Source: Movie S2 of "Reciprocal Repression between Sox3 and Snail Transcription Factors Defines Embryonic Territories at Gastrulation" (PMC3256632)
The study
The authors electroporate cultured chick embryos at stage HH2 with GFP alone or GFP plus Snail2 or Sox3 constructs, and follow cells near the primitive streak by time-lapse confocal microscopy during gastrulation. They ask how these two transcription factors influence cell behaviour.

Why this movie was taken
It is the tracking version of Movie S1, the control with GFP alone on the left side of the epiblast. Some individual cells were tracked by hand in ImageJ (Manual Tracking). Only the tracking overlay is visible, on black, with no cell image: each coloured dot is one tracked cell and the line of that colour is its path. The straight white line is not labelled; in the matching figure a white dotted line marks the midline, so it probably does so here. Recording began 6 h after electroporation, with one image every 10 min for 8 h (stage HH3+ to HH5). The file has only about 20 distinct frames, so the span shown is unsure. No clock, scale bar or orientation label.

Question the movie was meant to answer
How do individual control epiblast cells move over time relative to the primitive streak?

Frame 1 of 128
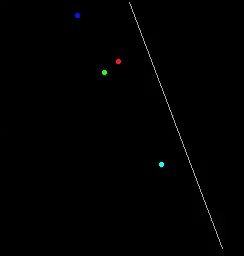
The system is the epiblast of a gastrulating chick embryo, the epithelial sheet that gives rise to all three germ layers. From other work, cells on either side converge on the midline primitive streak, where the basement membrane breaks down; there they undergo epithelial-to-mesenchymal transition and ingress as mesoderm and endoderm (PMC7511600). Snail2 marks these cells and is thought to promote the transition by repressing E-cadherin, although one study found it neither required nor sufficient (PMC4838233); Sox3 marks epiblast that stays ectodermal. These cells carry GFP alone, so their paths give the baseline for forced Snail2 or Sox3 expression.

At the start, four control cells lie on one side of the probable midline: a neighbouring pair, a distant cell well along the axis, and a fourth cell toward the opposite end. The midline in the matching cell-image movie (S1), which follows the edge of the labelled half, tilts away from the line here toward the distant cell, which therefore looks nearer than it is. By that midline, one pair member is clearly nearest and the other three lie about half as far out again. The pair can test whether adjacent cells travel together, as expected in a cohesive sheet. No cell has a path yet, and the tracks cannot show shape, junctions or depth, so ingression could not be confirmed directly.

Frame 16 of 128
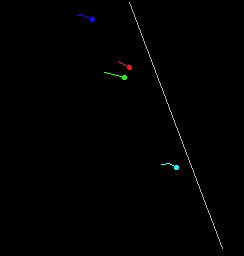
The control epiblast cells are converging on the streak, as expected while the sheet feeds cells toward it. All four move medially, each covering roughly a fifth to a third of its distance to the Movie S1 midline, with a shared movement along the axis of similar size. Their fairly direct paths suggest cells carried by directed tissue flow rather than wandering individually. Embryo drift could add a common displacement, but not the differences between cells.

The neighbouring pair travels the same way but not as a rigid unit: the more lateral cell moves faster and roughly halves its mediolateral lag, while their spacing along the axis changes little. The epithelium between them is therefore probably narrowing, through cell rearrangement, medial-lateral cell shortening or loss of intervening cells by ingression. From other work, actomyosin-driven intercalation and ingression both contribute to chick streak movements (PMC7511600), but these tracks cannot separate them. No tracked cell has reached the midline.

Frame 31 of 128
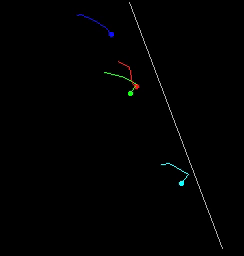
Two control cells have reached the flank of the streak and turned back, while the fourth cell continues medially, so the group no longer behaves as one converging sheet. The distant cell and the faster member of the pair reverse at about the same time and, although far apart along the axis, at nearly the same distance from the Movie S1 midline, about five cell widths. A common turning distance fits a streak edge where cells leave the epiblast. The faster cell's partner first slides mainly along the axis, then resumes a medial course.

From other work, ingressed mesodermal cells migrate away from the streak beneath the epiblast, so the reversals may mark ingression; the streak has width, so they need not reach the midline. Depth is invisible here, so this is a guess. The movement along the axis is shared by most cells traceable across the midline, so whole-tissue flow or embryo drift may supply it, but not neighbours moving oppositely across the axis. In the cell images the pair meets a third bright cell, so a hand-tracking identity swap could exaggerate their divergence.

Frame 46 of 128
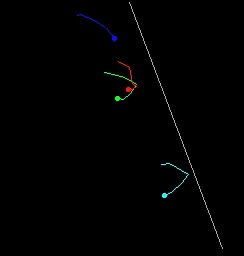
Three of the four control cells are now moving away from the probable midline, which strengthens the idea of an approach-then-exit sequence. The partner in the neighbouring pair reverses too, near where the faster cell turned, and follows it laterally. The divergence in the last note therefore now looks mainly like a delay between neighbours, and an identity swap would not change the fact that both cells leave. The distant cell retreats furthest and ends more lateral than it began, while the pair returns to roughly its starting distances.

Such delayed reversals fit cells entering the streak, undergoing EMT and migrating out as mesoderm beneath the incoming epiblast. In the cell images, several labelled cells across the midline also start moving outward, in the opposite direction, so this is a two-sided departure rather than embryo drift. Ingression remains a guess without depth, as lateral epiblast flow could also carry cells outward. The fourth cell keeps converging, then shifts slightly back, now nearer the midline than the others were when they turned.

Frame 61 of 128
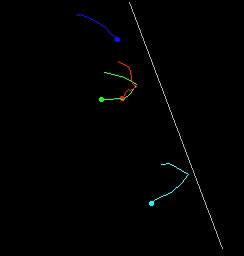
Outward movement is now sustained in three control cells, as expected if they have left the epithelium and are migrating away from the streak as mesoderm. All three end more lateral than they began. The distant cell and the faster member of the pair retreat by similar amounts, while the partner lags, then speeds up and reaches a point its neighbour had already passed. The pair spreads apart over the interval, which fits loosely connected, individually moving cells better than a tight sheet.

Meanwhile, the fourth cell makes a small medial advance and then nearly stalls, so its earlier step back was not a lasting reversal. It already lies closer to the midline of Movie S1 than the other three did when they turned, so reaching the streak flank does not by itself send a cell outward. Epiblast may be lingering there above exiting mesoderm, but this cell lies at a different axial level, so regional behaviour within one layer remains possible. Continued outward movement of labelled cells across the midline argues against whole-embryo drift.

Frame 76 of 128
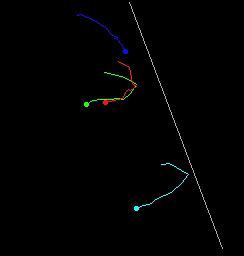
The three outward-moving control cells are now advancing steadily and together, like mesoderm streaming away from the streak. They cover nearly equal, almost purely lateral distances, even though one lies far along the axis from the neighbouring pair. The pair's spacing is kept and even shrinks slightly, so my earlier reading of loosely connected cells was too strong for this interval. From other work, chick mesoderm migrates collectively as an N-cadherin-linked meshwork whose cells often change relative position (PMC12578438), and FGF8 from the streak has been proposed to repel it (PMC7511600). Such uniform motion could also be passive carriage by a shared tissue flow.

The fourth cell has ended its stall. It now moves mainly along the axis, keeping an almost constant distance from the Movie S1 midline, well inside the distance at which the other three turned. It has not reversed, so it is probably still epiblast at the streak flank. Its motion again rules out drift as the sole cause, but without depth, separate layers remain unproven.

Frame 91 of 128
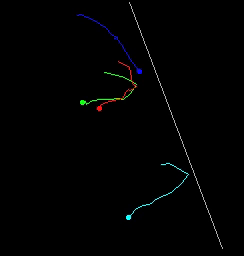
The fourth control cell now travels along the flank of the streak rather than into it, probably carried by tissue flowing parallel to the axis. It moves further than any other tracked cell, almost entirely along the axis; measured to the midline of Movie S1, it gains less than half a cell width. It stays well inside the distance at which the other three turned without reversing, so its response differs from theirs, though ingression could still lie ahead. It is now almost level along the axis with the leading pair member, which is still edging laterally. This weakens my earlier caveat that axial level alone might explain their different motion.

The three outward cells lose their uniform pace. The leading pair member slows and briefly backtracks along the axis, while its partner and the distant cell continue laterally and bend the other way. This argues against rigid shared carriage and suggests individual steering within a mesodermal stream, although small tracking errors could exaggerate the backtrack.

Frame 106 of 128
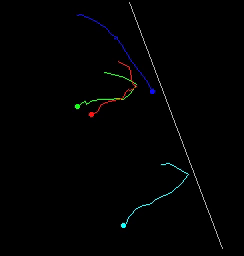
The fourth control cell still runs parallel to the midline, so the tissue at the streak flank may be flowing or lengthening along the axis. It moves faster than the other three while its distance from the Movie S1 midline hardly changes. It passes the axial level where the pair turned at about three-fifths of their distance from the midline, yet does not turn, so reaching that place does not oblige a cell to ingress. The streak may have narrowed, or this cell may be remaining in the ectoderm; it could still ingress.

The three outward cells continue laterally. The leading pair member recovers from its brief backtrack, and its partner gains slightly on it, fitting a loosely coordinated mesodermal stream. The fourth cell passes the partner's axial level while their courses diverge: one keeps beside the midline, the other moves out. Labelled cells across the midline also move outward as the fourth cell runs alongside. Separate layers would explain this contrast, but depth remains unseen.

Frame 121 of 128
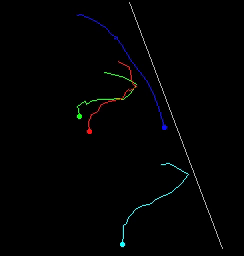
All four control cells now move the same way along the axis, so a shared axial movement has largely replaced their earlier separate courses. The fourth cell goes furthest and also drifts outward by about a cell width relative to the Movie S1 midline, without the sharp turn the others made. It may remain in the ectoderm, but the drift could also be the start of an exit, so its fate is open. A path beside the streak without departure is also what the companion tracks of non-ingressing Sox3 cells show.

The three outward cells also bend into the axial direction. The leading pair member nearly stops moving laterally, while its partner and the distant cell continue outward, so the partner almost catches up in lateral distance. Embryo drift could supply a shared part, but not the roughly fourfold range of axial displacement. Axis elongation or, late in this series, streak regression could drag midline tissue fastest, but without orientation this is a guess. The contrasting motion I used to argue for separate layers is much weaker here, so this interval adds little support for them.

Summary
In the gastrulating chick, epiblast cells converge on the primitive streak; from other work, some then undergo EMT, ingress and migrate away beneath the sheet as mesoderm. All four control cells converge at first (to frame 16). By frame 31 the distant cell and one of the neighbouring pair have turned back; the other pair member has turned by frame 46. These three then move steadily outward and, from frame 61, lie more lateral than they began. The fourth cell nearly stalls near frame 61, then runs beside the midline and edges outward by frame 121. Timing is unsure: the tracks hold 17 positions, spanning under 3 h if they are 10 min apart, or 8 h only if about 30 min apart. The three probably ingressed; the fourth may have stayed in the epiblast, but depth is unseen. Late on, all four share an axial movement.

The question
Control cells first move toward the streak, then follow different courses. Three approach, turn without crossing the midline and leave laterally; one approaches and then travels alongside it. Frames 1–16 show the shared convergence, frames 31 and 46 the reversals, frame 61 the outward movement and frames 91–121 the axial course. In the matching cell images (Movie S1), labelled cells across the midline also move outward, which argues against embryo drift. The movie answers the question partly. Directions are clear, but there is no scale or sure clock, no anterior-posterior label, and no view of depth to prove ingression. The line drawn here is tilted relative to the midline of Movie S1, so distances to it mislead. Four hand-picked cells cannot give the frequency of each behaviour.

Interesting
1. Measured to the Movie S1 midline, the distant cell and the pair turn at nearly the same distance, about five cell widths, although far apart along the axis and not all at once. This fits a streak edge of fairly uniform width where cells leave the epiblast. The distance is fairly clear, though a third bright cell beside the pair makes an identity swap possible; the cause is a guess. Imaging in depth with laminin staining would test it.

2. The fourth cell stays inside that turning distance for most of the movie without leaving, much as Sox3-overexpressing cells run alongside the streak in the companion tracks. It may lack ingression competence, or the streak may have changed by then. Confidence is low, with one cell. Staining it for Snail2 and Sox3 after tracking, or photoconverting early and late arrivals, would separate these.

3. The outward cells bend axially late, in the direction the near-midline cell moves several times farther. Axis elongation or streak regression may couple the layers, guidance cues may change, or drift may add a shared part. The bend is clear; coupling is uncertain. Mapping flow in both layers against fixed embryo landmarks, with FGF inhibition, would help.

